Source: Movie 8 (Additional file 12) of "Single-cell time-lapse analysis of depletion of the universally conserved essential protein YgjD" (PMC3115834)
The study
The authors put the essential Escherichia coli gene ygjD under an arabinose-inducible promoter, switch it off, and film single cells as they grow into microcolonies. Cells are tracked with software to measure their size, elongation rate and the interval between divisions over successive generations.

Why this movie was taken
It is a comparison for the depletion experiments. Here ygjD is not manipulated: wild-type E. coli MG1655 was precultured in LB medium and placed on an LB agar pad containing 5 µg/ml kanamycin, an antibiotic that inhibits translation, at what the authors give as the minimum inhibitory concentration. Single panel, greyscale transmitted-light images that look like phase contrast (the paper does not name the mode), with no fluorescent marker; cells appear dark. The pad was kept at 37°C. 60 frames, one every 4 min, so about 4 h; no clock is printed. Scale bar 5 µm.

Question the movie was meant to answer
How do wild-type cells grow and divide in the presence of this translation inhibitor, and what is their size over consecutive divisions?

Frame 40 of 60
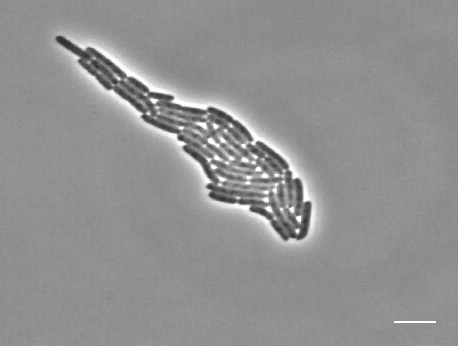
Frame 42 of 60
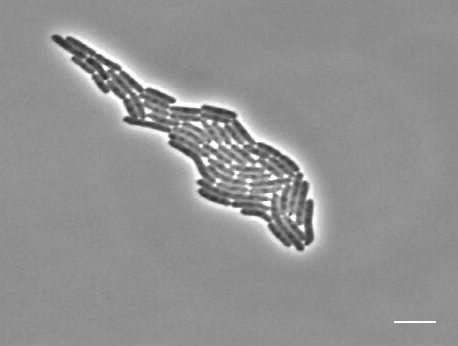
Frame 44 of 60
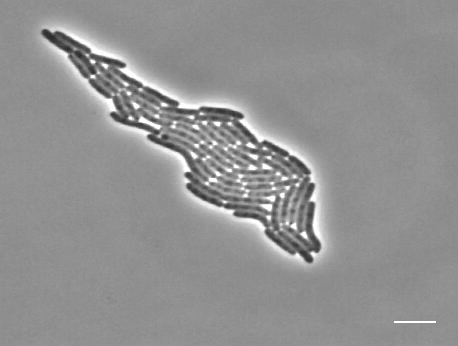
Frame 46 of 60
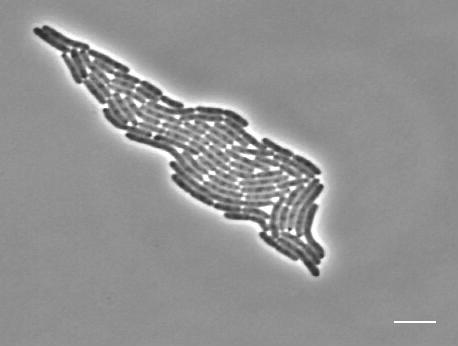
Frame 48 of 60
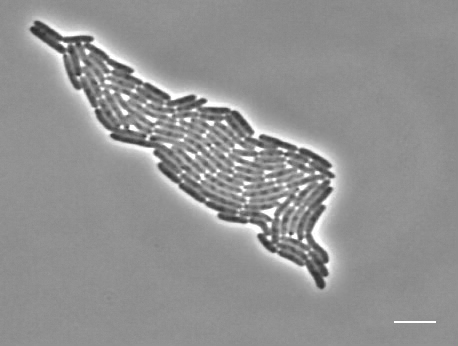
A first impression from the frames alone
A tip cell stops elongating and dividing for over an hour beside a neighbour that keeps growing. Frames: this cell stays near 5 µm with no waist from about frame 40, while the adjacent tip rod elongates, slides past it, divides near frame 48 and later folds at its middle. Established: aminoglycosides cause mistranslation and protein aggregation, and earlier E. coli work has linked old poles with aggregates and slower growth. Inference: nutrients and pad drug should be almost the same for touching edge cells, so an internal difference is likely, such as uneven drug uptake or an inherited burden. As the end cell of the file it might carry an old pole, but its ancestry has not been traced. It stalls at a length where other cells normally divide, so both elongation and septation may be arrested.

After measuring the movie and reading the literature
A tip cell stalls; its likely sister too
In one bacterial colony on kanamycin, a cell at the tip stopped growing for over an hour beside growing neighbours, its probable sister hardly grew either, and one pair of sisters at the other end grew slowly; why is untested.

What could not be tested comes first. There is one kanamycin movie; I have no complete lineage tree, no count of all cells, no tracked drug-free colony, and no comparison of sisters with equally close non-sisters. My attempt at a colony-wide growth map failed. Cause and clustering are therefore open.

The observation itself holds, for 1 of 1 cell named. A rod at the upper-left tip grows from 3.6 to 4.9 µm between frames 35 and 39, then stays near 4.2-5.1 µm to frame 57 without a visible septum. Its doubling time goes from 37 min to about 520 min, or 328 min if the less reliable last frames are included. A touching neighbour doubles in 25 min and divides; another cell nearby doubles in 43 min. Dips at frames 41-45, a brief waist signal at 42-43 and a rise at 58-60 go against a perfect stall; in each case another cell overlaps the end or side.

Following relatives added three slow cells. The tip cell's probable sister stays about 28-33 px by hand from frame 41, though its length drops between frames 40 and 41, so its early identity is less sure, and its gap-to-gap length creeps up. At the other end one edge cell divides at frames 47-48 and both daughters then lengthen by about a third in 48 min, slowed rather than arrested; one has a dark inclusion, the other a bleb. Thus 2 of 2 affected pairs that I followed have two slow members, but both were chosen after a slow cell was noticed.

Simple old-pole inheritance would separate sisters, and by a hand trace about 80% secure the founder-old-pole line kept growing next door. Drug injury shared by close relatives is my best guess (55%), but shared position is a live rival, and the first pair stall at different lengths.

Drug-free MG1655 in Figure S2A shows no long non-divider, yet ends near 165 min, around when the first stall begins. Ends of three other movies show none by eye, unmeasured.

The paper reports only that size did not fall, and Figure S4B plots dividing cells to about 176 min, which leaves non-dividers out. Nearest is PMC6122811, where arrested E. coli cluster by lineage under lactose toxicity; new here is only the drug, in two pairs.

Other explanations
1. Local or positional effect (pad, mechanics, drug patch), 15%. For: sisters are adjacent; both pairs are at colony ends. Against: touching cells doubled in 25 and 43 min. Not tested further.
2. Sporadic cessation unrelated to drug, 13%. For: PMC546039 saw 16 cells cease growing without drug. Against: four slow cells in one colony, in two families; but I did not count the colony, so no rate can be compared.
3. Old-pole ageing or aggregate inheritance alone, 12%. For: known in E. coli; the tip cell's outer pole is older than its inner one; F and G carry dark or blebbed poles or bodies. Against: both members of each pair are slow; by hand trace the founder-old-pole line's daughter grew at f42-48. That trace is about 80% secure, and one neighbour is one case.
4. Measurement error or a hidden division, 5%. For: the length dips and f42-43 waist above. Against: clear outer outline, no later septum, and the waist measure reads 50 on the dividing neighbour.

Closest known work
PMC6122811 (opened at search passages) is nearest: in E. coli microcolonies on high lactose, growth-arrested or dead cells cluster in the lineage. Same: related cells arrest together beside growing kin. Differs: metabolic toxicity, full lineages, quantified. Left as new: only the drug, and only as two hand-picked pairs.
PMC546039 (opened at passages): drug-free E. coli, 16 cells ceased growing, biased to old poles. Same: rare lasting cessation. Differs: no drug.
PMC6112618 (opened at passages): streptomycin inclusions inherited asymmetrically, carriers more robust. Same: aminoglycoside, inclusions. Differs: sisters differ.
PMC10953537 (abstract only): chloramphenicol growth states in resistant E. coli. PMC11578582 (abstract only): slower old daughters.

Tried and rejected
Optical-flow elongation map for a colony-wide count: unreliable, median strain 0.05-0.07 per frame is below colony growth, patches of spurious negative strain, known stalled cell not isolated. Automatic area masks failed on many late frames; the 32 min late doubling uses frames picked by hand. First sister script crashed, redone. Hidden division of the tip cell at f42-43 judged unlikely, not impossible. My earlier statement that the colony holds a few hundred cells was not counted and is withdrawn.

